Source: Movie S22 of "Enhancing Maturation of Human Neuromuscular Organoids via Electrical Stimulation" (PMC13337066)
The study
The authors grow organoids containing spinal cord neurons and skeletal muscle from human induced pluripotent stem cells, give some of them repeated electrical pulse stimulation (EPS), and compare them with unpaced controls.

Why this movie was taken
It is one of three calcium recordings (control, stable EPS, increasing EPS). This one is labelled day 60 chronic EPS, increasing: 30 min of pulses every other day from about day 30 to day 60, with pulse settings raised every 10 days. The intact organoid was attached to a Matrigel-coated plate for four days and loaded with Fluo-8 AM (grey here, brighter when calcium rises). Recordings were aimed at neurons in the outer region; muscle cells may also be present. Spinning disc confocal, single panel. Labels read "Baseline" and "Glutamate (25 uM)"; the latter appears on a black card. Methods: baseline 1 min at 1 frame/s, then 1.5 min at 10 frames/s after glutamate; the movie's playback timing is not stated. Scale bar 50 µm. The cell line is not stated for this movie (probably WTC-11 with GFP-tagged titin).

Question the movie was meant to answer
What does the calcium signal in these cells do before and after glutamate is added?

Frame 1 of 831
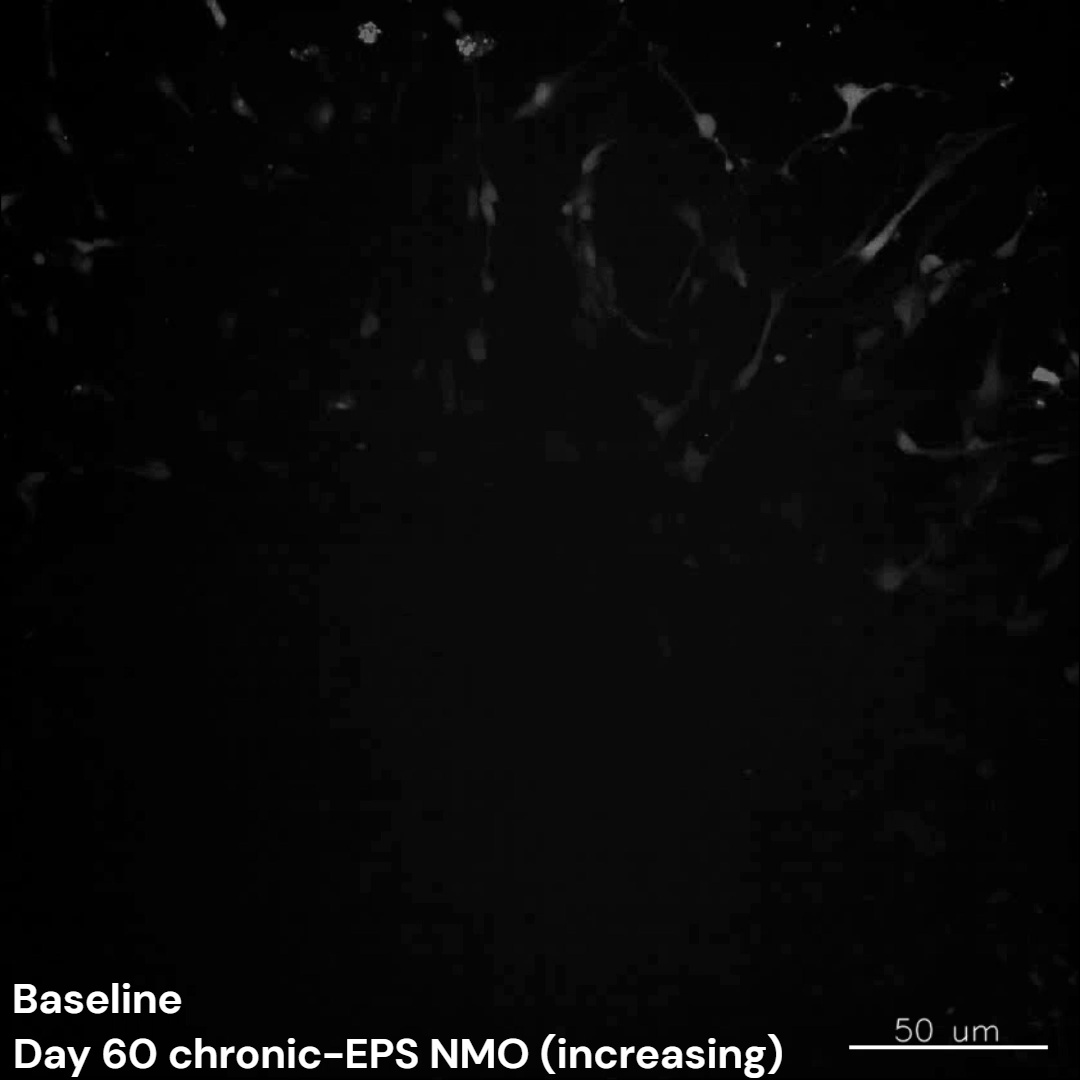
The cells here are spinal cord neurons, and possibly some muscle and supporting cells, that have spread from the outer region of a human neuromuscular organoid onto Matrigel. Neurons normally hold cytosolic calcium near 100 nM by pumping it out of the cell and into the endoplasmic reticulum. When they fire, voltage-gated channels admit calcium, and Fluo-8 brightens. Glutamate should open AMPA, kainate and NMDA receptors, depolarising any cell that carries them and raising its calcium; metabotropic receptors can also release calcium from stores. Vertebrate muscle is driven by acetylcholine, so muscle would be expected to respond mainly through motor neurons. The recording therefore tests whether cells after a month of escalating pacing are spontaneously active, and whether they respond to glutamate.

At baseline, most cells are dim, consistent with low resting calcium. Several have compact bodies with thin processes reaching toward neighbours, as neurons would, while longer spindle-shaped cells could be glia, fibroblast-like cells or immature muscle; shape alone cannot decide. A few brighter bodies may hold more calcium or simply more dye, and the granular clusters are probably dying cells. Much of the field shows almost no cells, either because it is empty or because cells there are out of focus or poorly loaded. One frame cannot reveal activity.

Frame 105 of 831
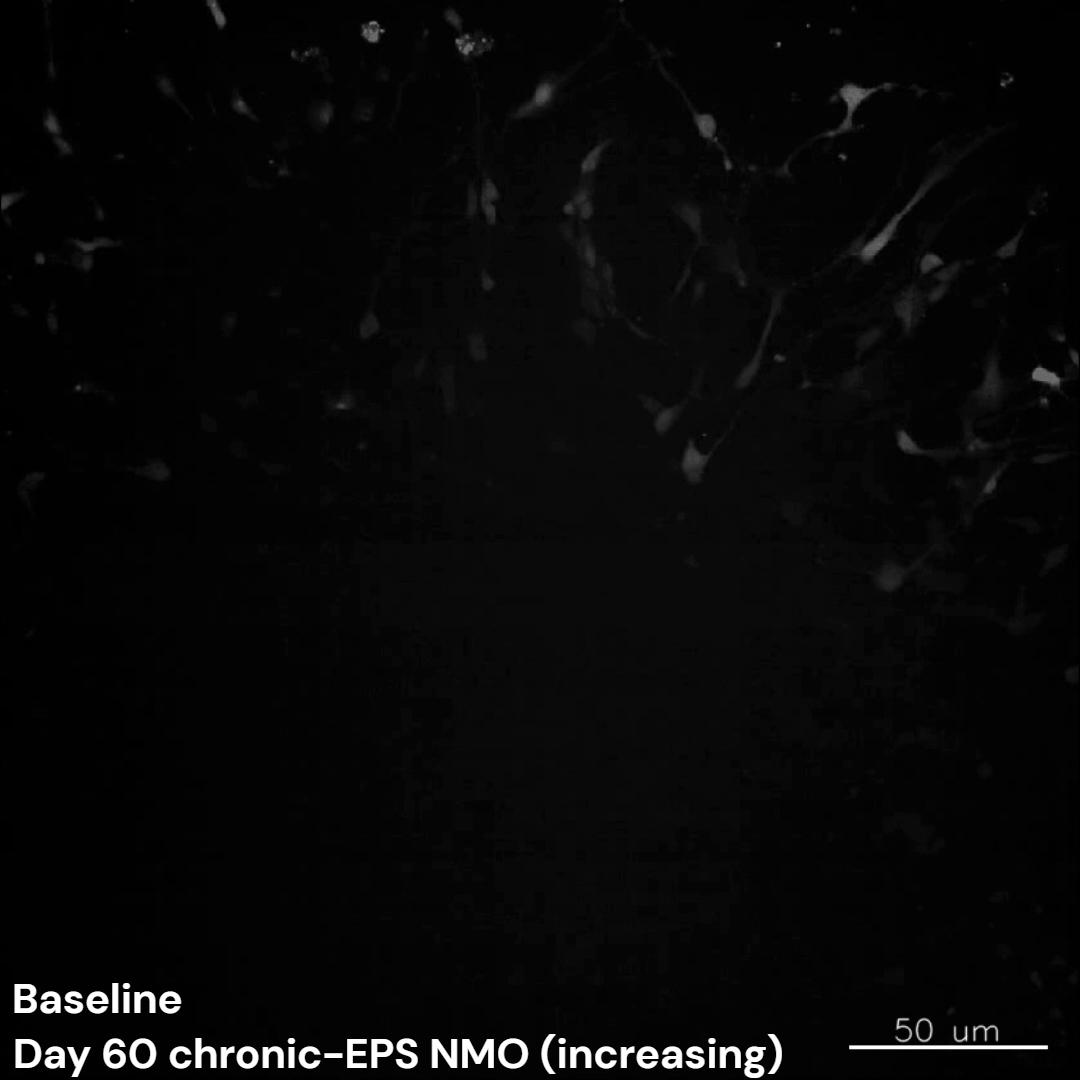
Several cells are spontaneously active before any glutamate arrives, each on its own schedule. The outer of two compact cells at the free edge rises near frame 35, recovers, and is at the peak of a second rise at frame 105. The deeper cell beside it pulses more often, about six times. A large-bodied cell near the long spindle-shaped cell more than doubles its Fluo-8 signal near frames 40 and 65, a blurred, broad cell nearby flashes near frames 41 and 80, and one of the broad cells beside the curved group flashes at the start and again near frame 62. The branched and spindle-shaped cells stay nearly constant, so a focus or illumination change cannot explain these events.

Brief bursts of action potentials opening voltage-gated calcium channels, followed by pumping and exchange, would explain rises that begin and end this cleanly. If the stated one-minute baseline fills this segment, each lasts a few seconds, which also suits store release in glia or immature muscle.

Two cells peak together near frame 40 but apart afterwards, and no wave crosses the field. Most cells stay quiet, so baseline activity is recurrent in a minority and not convincingly synchronous.

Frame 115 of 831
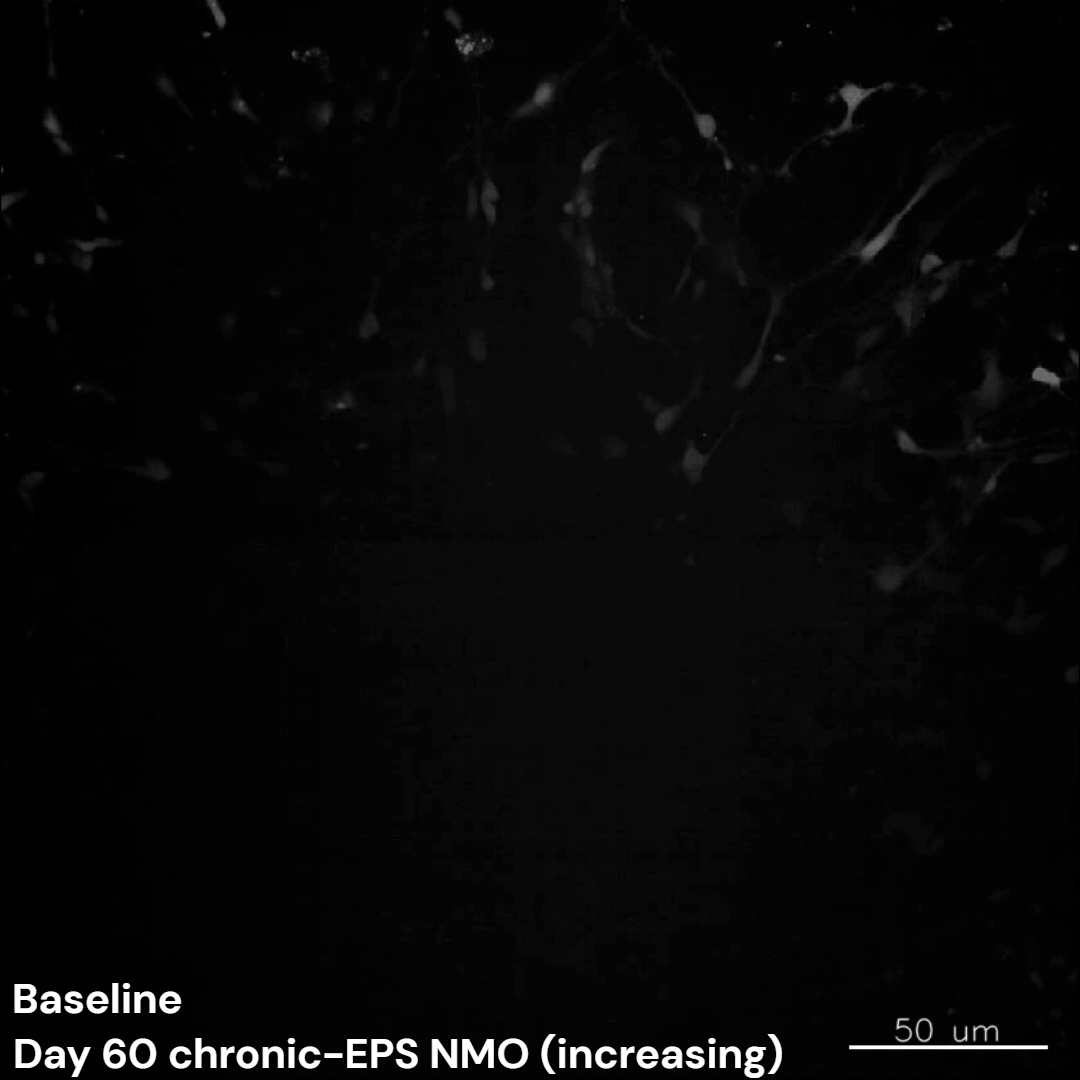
The outer cell at the free edge is clearing the calcium from its second rise: its body fades back toward the resting level, while the branched and spindle-shaped cells hold steady. Recovery means calcium removal is still working, probably through plasma-membrane pumps, sodium-calcium exchange and uptake into the endoplasmic reticulum. A dying or leaky cell would be more likely to stay bright. The decline alone still cannot separate a neuronal burst from store release.

The deeper cell beside it shows only a small rise at about the same time, within its usual pulsing, so there is no good evidence that activity is passed on. Far from this pair, two abutting elongated cells are already well above their earlier level before the label changes, so their calcium rise began spontaneously.

Between frames 113 and 115, several granular clusters vanish or shift in a single step while every attached cell stays in place. These are probably loose debris or dying cells moved by liquid, or displaced during a break in filming for the addition. Their loss should not be read as a calcium fall, and the glutamate recording may begin slightly before its label.

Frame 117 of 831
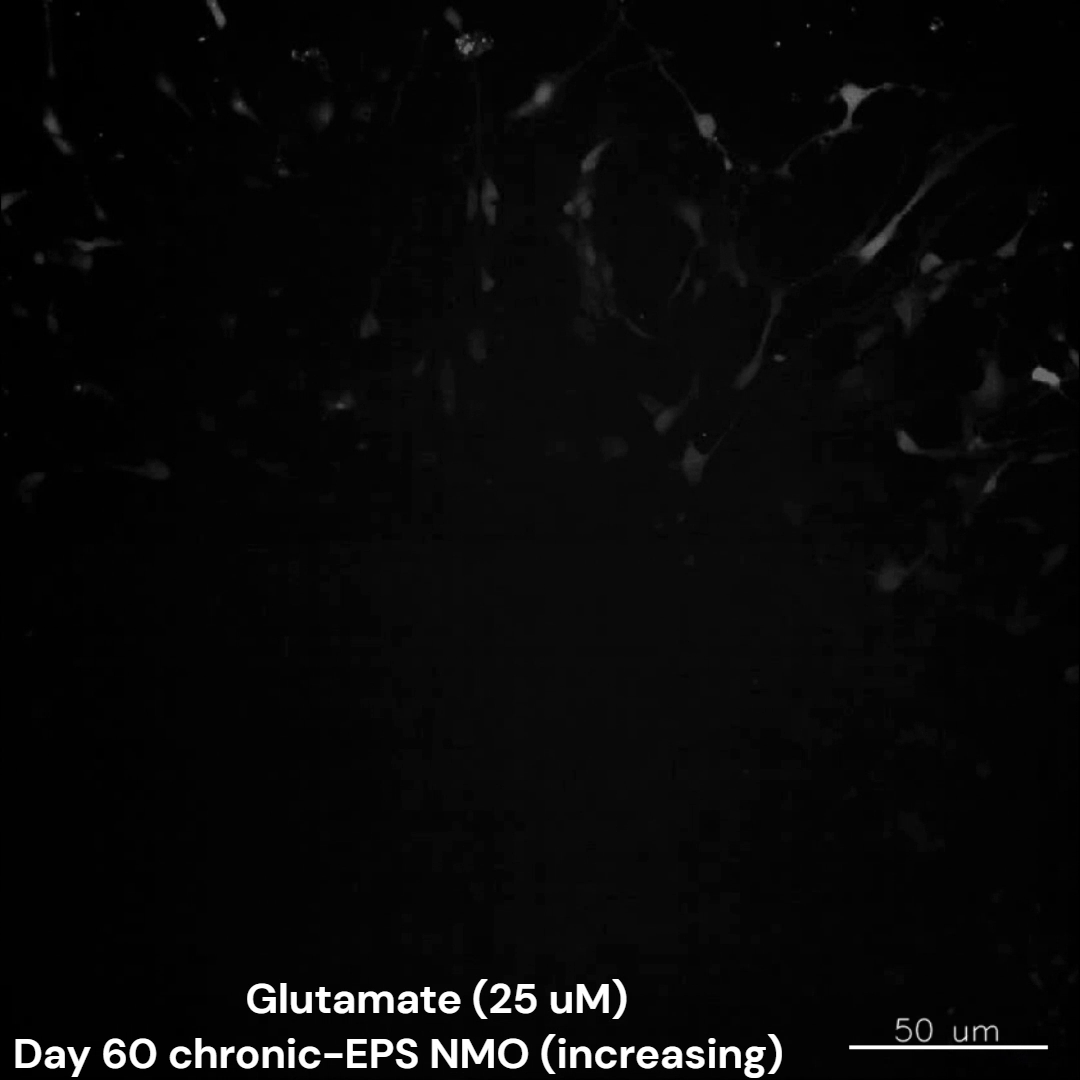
The cells have entered the glutamate part of the recording, but none shows a clear calcium response yet. The outer cell at the free edge continues its recovery, and the spindle-shaped, branched and curved-group cells keep nearly the same Fluo-8 signal across the label change. The two abutting elongated cells remain high, but their rise began earlier. The outgrowth holds its position, so the same cells can be followed before and after glutamate.

Ionotropic glutamate receptors open within milliseconds of binding, and calcium entry follows quickly. The quiet state could mean that glutamate has not yet reached these cells at an effective concentration, or that they carry few functional receptors. The shift of loose debris just before suggests a break in filming, so an early response could also have been missed, because AMPA receptors desensitise rapidly. These first frames cannot separate those options. Imaging should now be tenfold faster. If the stated durations fill both segments, each frame now covers about a quarter of the earlier time, and the same calcium event will look slower.

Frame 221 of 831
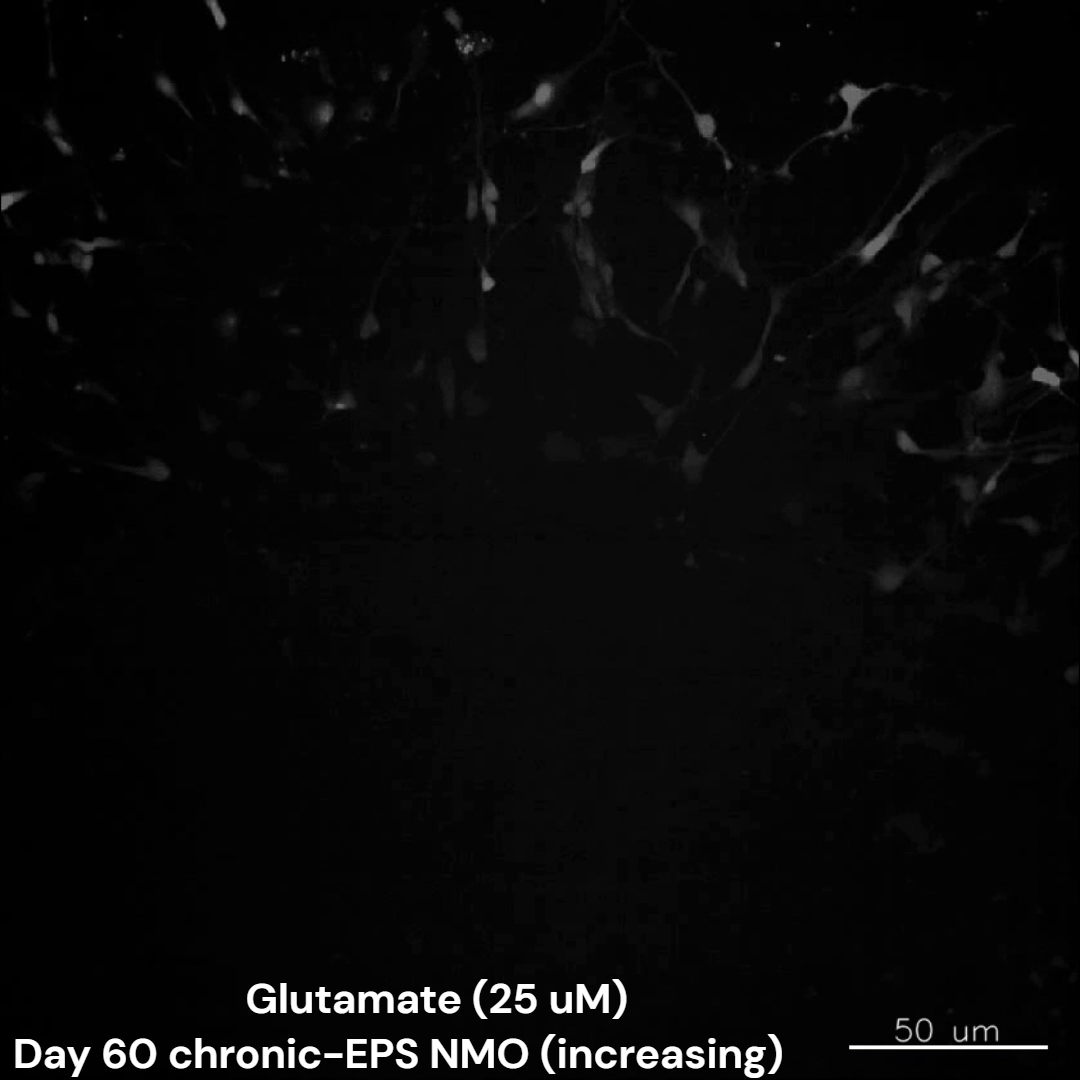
Most cells in the outgrowth now raise their calcium together, a broad and sustained response consistent with glutamate. The median cell is about 40% brighter than at baseline. The upper cell of the curved group doubles its Fluo-8 signal early, the broad cells beside it follow, and a compact cell hanging from a thin process rises about fourfold. Cells on both sides of the field join, and even the spindle-shaped and branched cells rise modestly. A cluster of debris does not brighten, so a gain change is unlikely.

The staggered onsets follow no clear path across the field, which favours differences in receptors or access to glutamate over cell-to-cell spread. Lasting elevation fits continued entry through glutamate receptors and voltage-gated channels; metabotropic store release is also possible, including in glia. If the stated duration fills this segment, most cells reach half their rise within roughly 5 to 8 seconds.

The outer free-edge cell does not rise. The deeper one rises briefly and falls, and the blurred, broad cell that flashed at baseline peaks and begins to recover. One abutting elongated cell loses much of its signal while its partner climbs. Discrete firing is not resolved; in mouse spinal cord slices, glutamate evoked action-potential bursts of about a second within calcium rises lasting tens of seconds (PMC3490774).

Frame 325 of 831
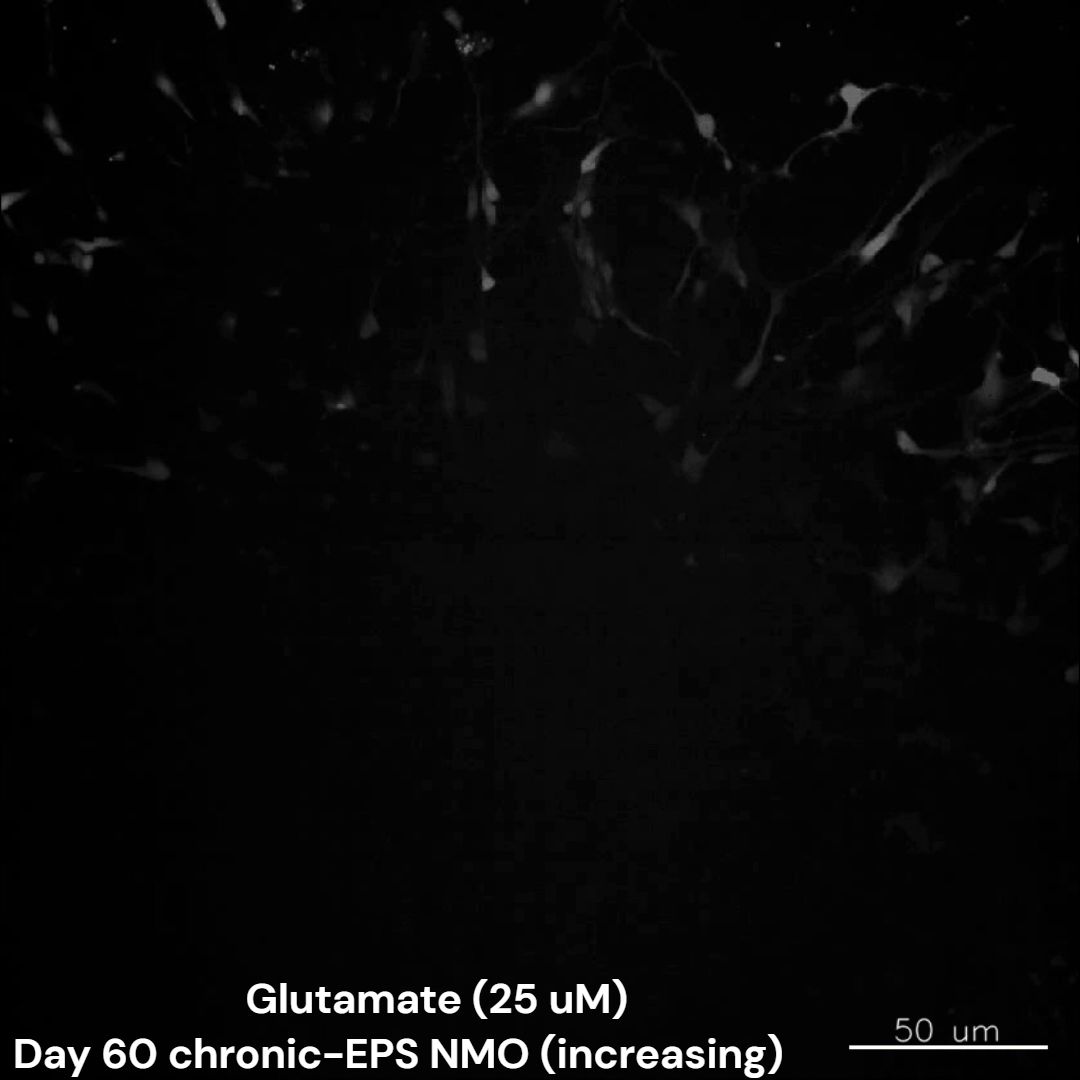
The glutamate response reaches its crest and begins to decay: calcium stays raised in most cells, but is now falling. A rounded cell near the upper edge of the outgrowth loses about a third of its Fluo-8 signal after peaking. The broad cells beside the curved group and the curved group itself decline more gently, while the branched and long spindle-shaped cells end close to where they began after a small further rise. The compact cell on its thin process holds near its peak and has only begun to fall.

A decline with glutamate presumably still present would fit receptor desensitisation, calcium-dependent inactivation of NMDA receptors and voltage-gated channels, and continued pumping of calcium out of the cell and into stores. Glutamate uptake by glia could also contribute. Cell-free areas darken too, so bleaching or less out-of-focus light probably adds a shared part; the unequal fading is better evidence for calcium removal.

Not every cell follows this course. One of the two abutting elongated cells falls to a trough and then starts to rise again as its partner declines. The outer free-edge cell shows only a small bump. This opposite behaviour in touching cells suggests that each controls its calcium separately, and no wave or synchronous flash appears.

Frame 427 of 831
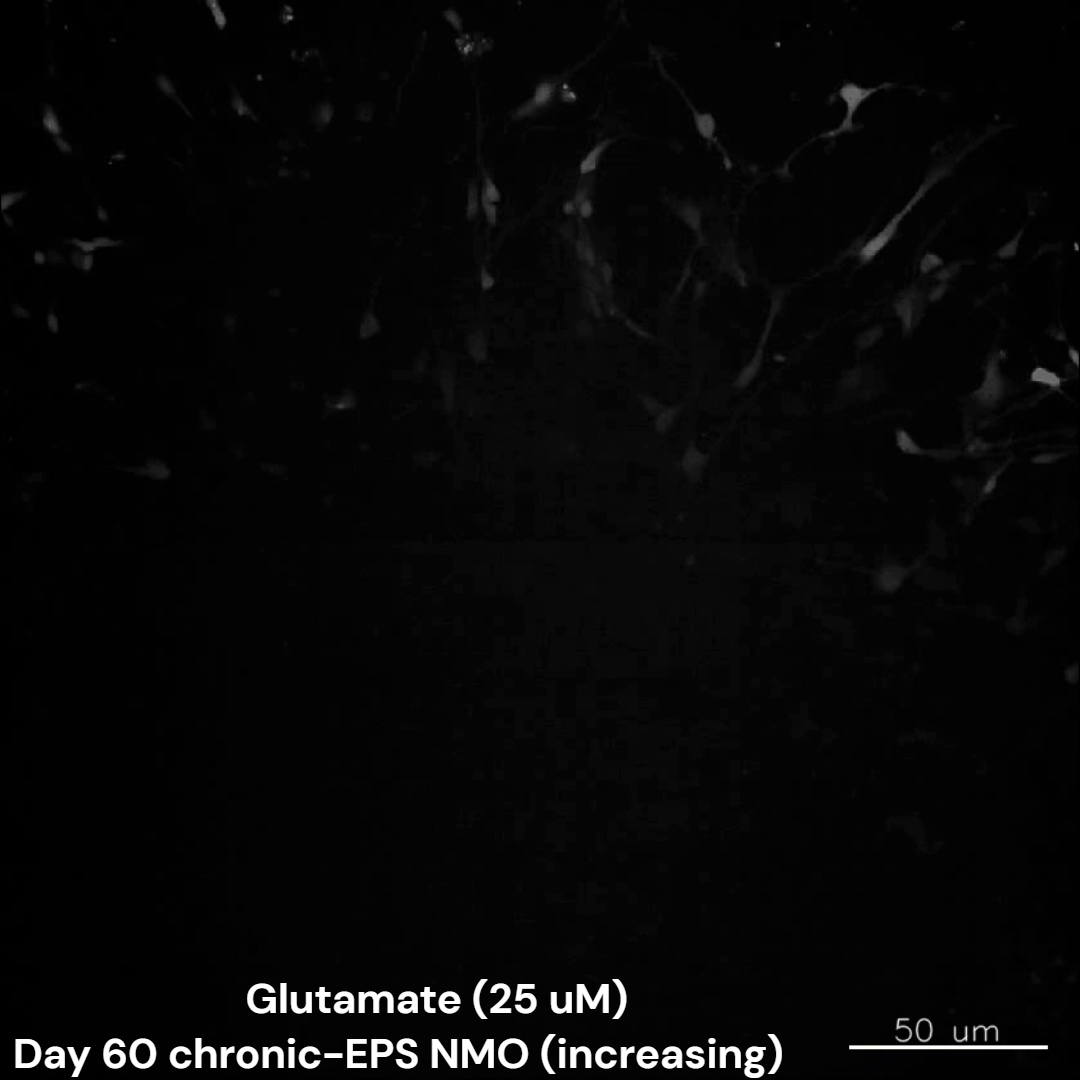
Most glutamate responders continue to lower their calcium, each at its own pace, but individual cells still produce new rises. The compact cell hanging from a thin process now shows a clear fall, losing about half its Fluo-8 signal. The broad cells beside the curved group also dim further, while the branched cell and the upper end of the curved group keep most of theirs. The typical cell has come back to about its pre-glutamate brightness.

This suggests that calcium removal now exceeds entry, probably as receptors desensitise and pumps continue to work. Shared dimming from bleaching could make the recovery look more complete than it is, but the stronger loss in the compact cell favours a cell-specific calcium fall.

The deeper cell at the free edge brightens to a peak near frame 365 and then recovers, while its outer neighbour holds steady. It pulsed repeatedly at baseline, so this is probably the same activity continuing; part of its slower appearance can come from the changed playback. One abutting elongated cell also climbs to a second high level as its partner fades. These local rises do not spread. A granular speck beside one upper cell is probably debris, not a calcium signal.

